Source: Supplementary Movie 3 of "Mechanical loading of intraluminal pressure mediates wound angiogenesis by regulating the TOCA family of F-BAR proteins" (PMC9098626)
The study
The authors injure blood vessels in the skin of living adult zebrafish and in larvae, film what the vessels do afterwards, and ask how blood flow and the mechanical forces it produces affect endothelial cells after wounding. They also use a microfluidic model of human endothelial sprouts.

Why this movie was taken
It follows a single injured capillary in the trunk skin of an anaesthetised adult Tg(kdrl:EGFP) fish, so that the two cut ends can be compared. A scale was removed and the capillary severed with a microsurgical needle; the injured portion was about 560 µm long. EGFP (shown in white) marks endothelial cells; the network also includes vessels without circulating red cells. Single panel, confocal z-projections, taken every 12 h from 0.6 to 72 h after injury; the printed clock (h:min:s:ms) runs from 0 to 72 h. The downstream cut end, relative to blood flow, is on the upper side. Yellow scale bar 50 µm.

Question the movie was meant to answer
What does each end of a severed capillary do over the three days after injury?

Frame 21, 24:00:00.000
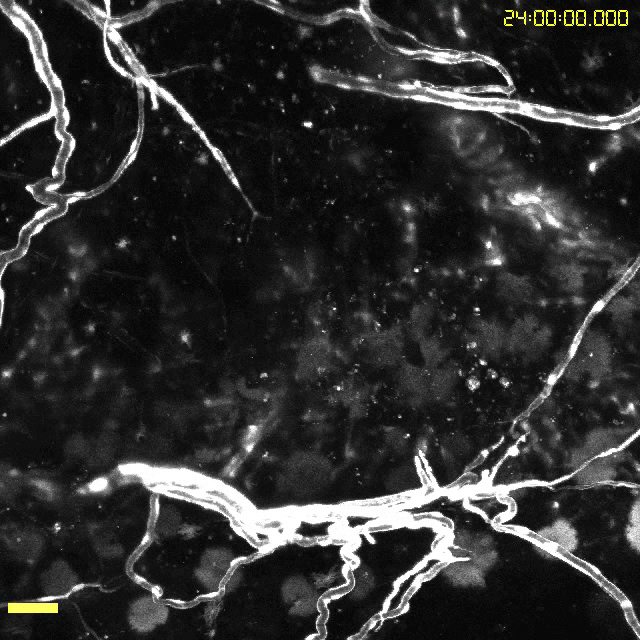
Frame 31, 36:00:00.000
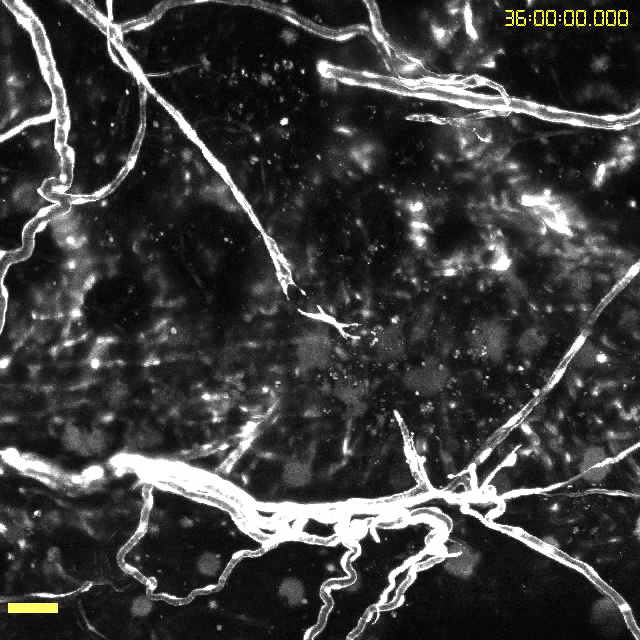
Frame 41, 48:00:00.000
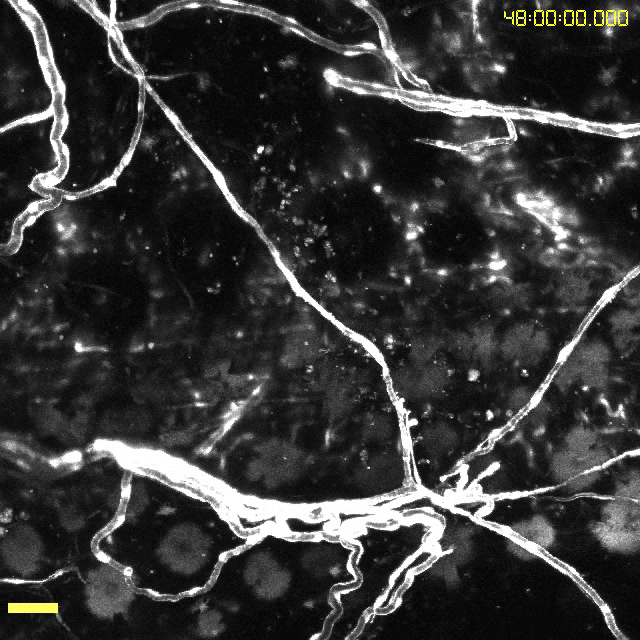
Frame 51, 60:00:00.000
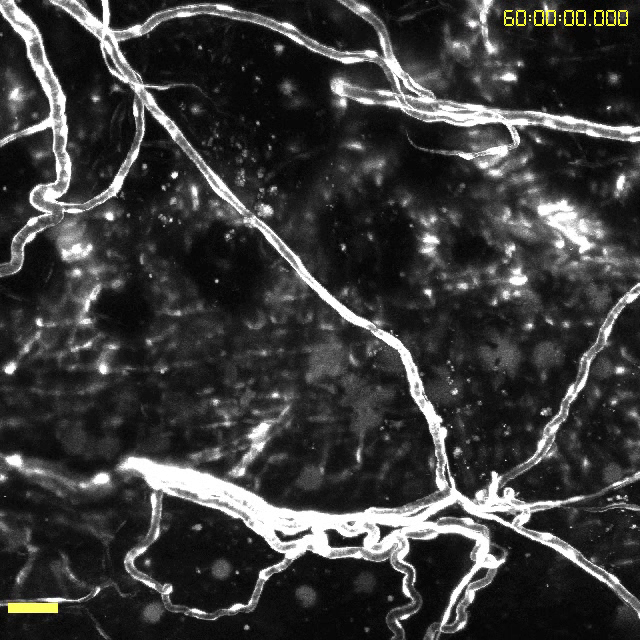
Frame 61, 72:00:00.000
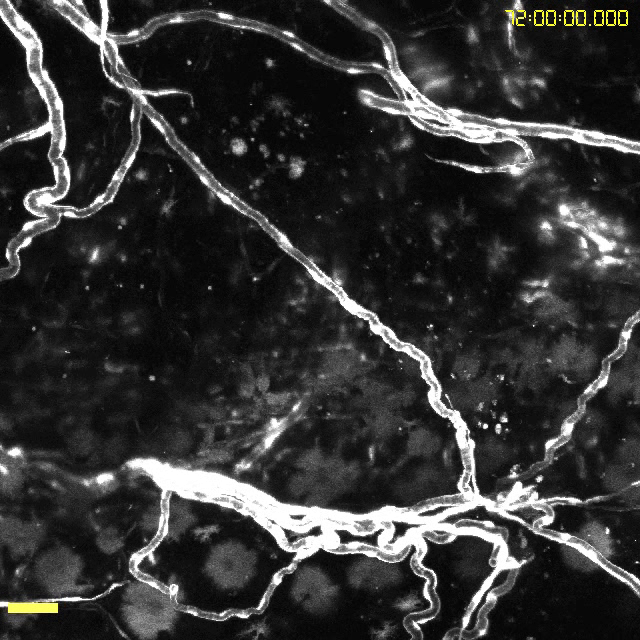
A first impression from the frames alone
A leading endothelial piece lies beyond a signal gap and the later vessel bends at its position. Frames: at 36 h a branched spindle about 70 µm long lies about 15 µm beyond the connected stalk and is angled more shallowly across the wound than the stalk. At 48 h the continuous vessel has a shallow stretch and then a bend near that place before running steeply to the upstream junction. Inference: the piece was probably incorporated, and the front may have wandered and then turned toward the upstream projection. It may be a tip cell joined by an unseen thread, a truly detached cell that rejoined, or an EGFP-positive remnant used as a stepping stone. Endothelial cells usually migrate as connected chains, so real detachment in an adult capillary would be notable.

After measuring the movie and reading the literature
Gap behind the leading cell, contact unresolved
In one image of a cut fish skin capillary regrowing, a branched piece about 70 µm long sits just ahead of the new sprout with no visible link, and 12 hours later a continuous vessel runs there; a hidden thread or fish movement could explain the gap, so nothing shows that a cell let go.

First, what could not be tested: whether the piece is physically separate. That needs z-planes or a membrane reporter imaged every 10-15 min, and neither is in the file. A slip test that could be run came out against the detachment reading.

When a skin capillary is cut, the downstream stump grows back across the wound. At 36 h the growing stalk seems to end, and a branched bright piece lies beyond it. That is true in the pixels: 61-71 µm long, tilted about 27 degrees, with an 11-19 µm gap at background brightness. Nothing comparable was there at 0, 12 or 24 h. At 48 h a continuous vessel has a shallow stretch that overlaps the piece after registration; the sharper bend lies roughly 25 µm further on. This is one event in one of seven distinct images.

Two ordinary readings are strong. At 24 h the same front was led by a thin, dim but continuous process with a small swelling, so at 36 h a leading cell could hang on a process lost in the projection. And a single shift of (-12,-11) px brings both pairs of facing prongs together within 1.4 px, as fish movement between z-slices might cause, although I picked the prongs by eye and the shift would not remove the kink.

Among four other movies opened, one (Movie 2) has a similar isolated branched piece, at 54 h, 11-15 µm from its neighbour. A sprout crosses that area at 66 h, but the 60 h object lies elsewhere, so no rejoining was followed. None was seen in Movies 4 and 12 or in sampled frames of Movie 1. An automatic count was no help: it also flagged the 24 h stalk, continuous by eye, and gave 188 hits in Movie 1, so thresholded gaps are common here.

The authors print the piece in Fig. 1b and put the leading-edge arrowhead at it; Supplementary Fig. 1 and Fig. 2c mark nothing similar, and no passage found discusses it. The nearest paper opened, PMC2685470, shows contacts detaching in VE-cadherin morphant embryos. A leading cell leaving and rejoining its own stalk in normal adult repair would be new, but it is not shown.

Judgement: real gap in signal; hidden contact about 55%, motion slip about 20%, true transient detachment about 18%. Endothelial identity, fate and cause are inferred. Inspecting the original z-planes is the cheapest decisive check.

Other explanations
Projection or motion slip between z-slices: about 20%, raised after the slip test. For: one shift of (-12,-11) px fits both prong pairs within 1.4 px; some 36 h edges look jagged. Against: the shift does not remove the kink; prongs were chosen by eye, so the fit is not an unbiased test; Movie 2 has a similar gap. Needs z-planes.
True transient detachment and rejoining: about 18%. For: background-level gaps in 2 movies. Against: not tracked in either; 12 h and 6 h steps; none seen in the three other movies; thin link at 24 h.
Other EGFP-positive cell, e.g. macrophage-like: about 4%. Vessel-like brightness and alignment speak against it; PMC11303510 (abstract only) keeps it open.
Injury remnant used as a stepping stone: about 3%. Nothing comparable at 0-24 h; a dim or out-of-volume remnant is possible.

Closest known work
Nearest opened: PMC2685470 (passages). In VE-cadherin morphant zebrafish embryos sprouts make contact and then detach. Same: endothelial contacts separating in vivo. Differs: embryos, depleted cadherin, sprout from target vessel. What would be new is a leading cell parting from its own stalk and rejoining in unmutated adult repair, and that is not shown here.
PMC8380458 (opened, passages): rasip1 mutants, a stalk cell detaches from the dorsal aorta and moves up the sprout. Same: a junction lost within a sprout. Differs: mutant embryo, base not front.
PMC9098626 (source, opened in passages): prints the piece as the leading edge without comment.
PMC6045577 (opened by keyword only, no match for detach, isolated or disconnected): live imaging of wounded mouse cornea; similar setting.
Not opened, abstracts only: PMC4275597 (tip cells reverse direction in fin regeneration), PMC8484481 (collagen guides capillary regrowth), PMC11303510 (macrophage-like cells in fin vessels).

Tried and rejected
Frames 32-50 as extra evidence: held copies. Remnant in place: nothing comparable at 0-24 h. Visible thread: least-dark paths and threshold linking found none. Bend exactly at the piece: not supported after registration. Slip as an explanation: tested, came out compatible, so kept as a rival. Automatic counting of isolated pieces: rejected as a frequency estimate because it flags connected vessels. Movie 2 48 h rod and 54 h tip piece: join neighbours at threshold 81; the 60 h object is too dim to identify.

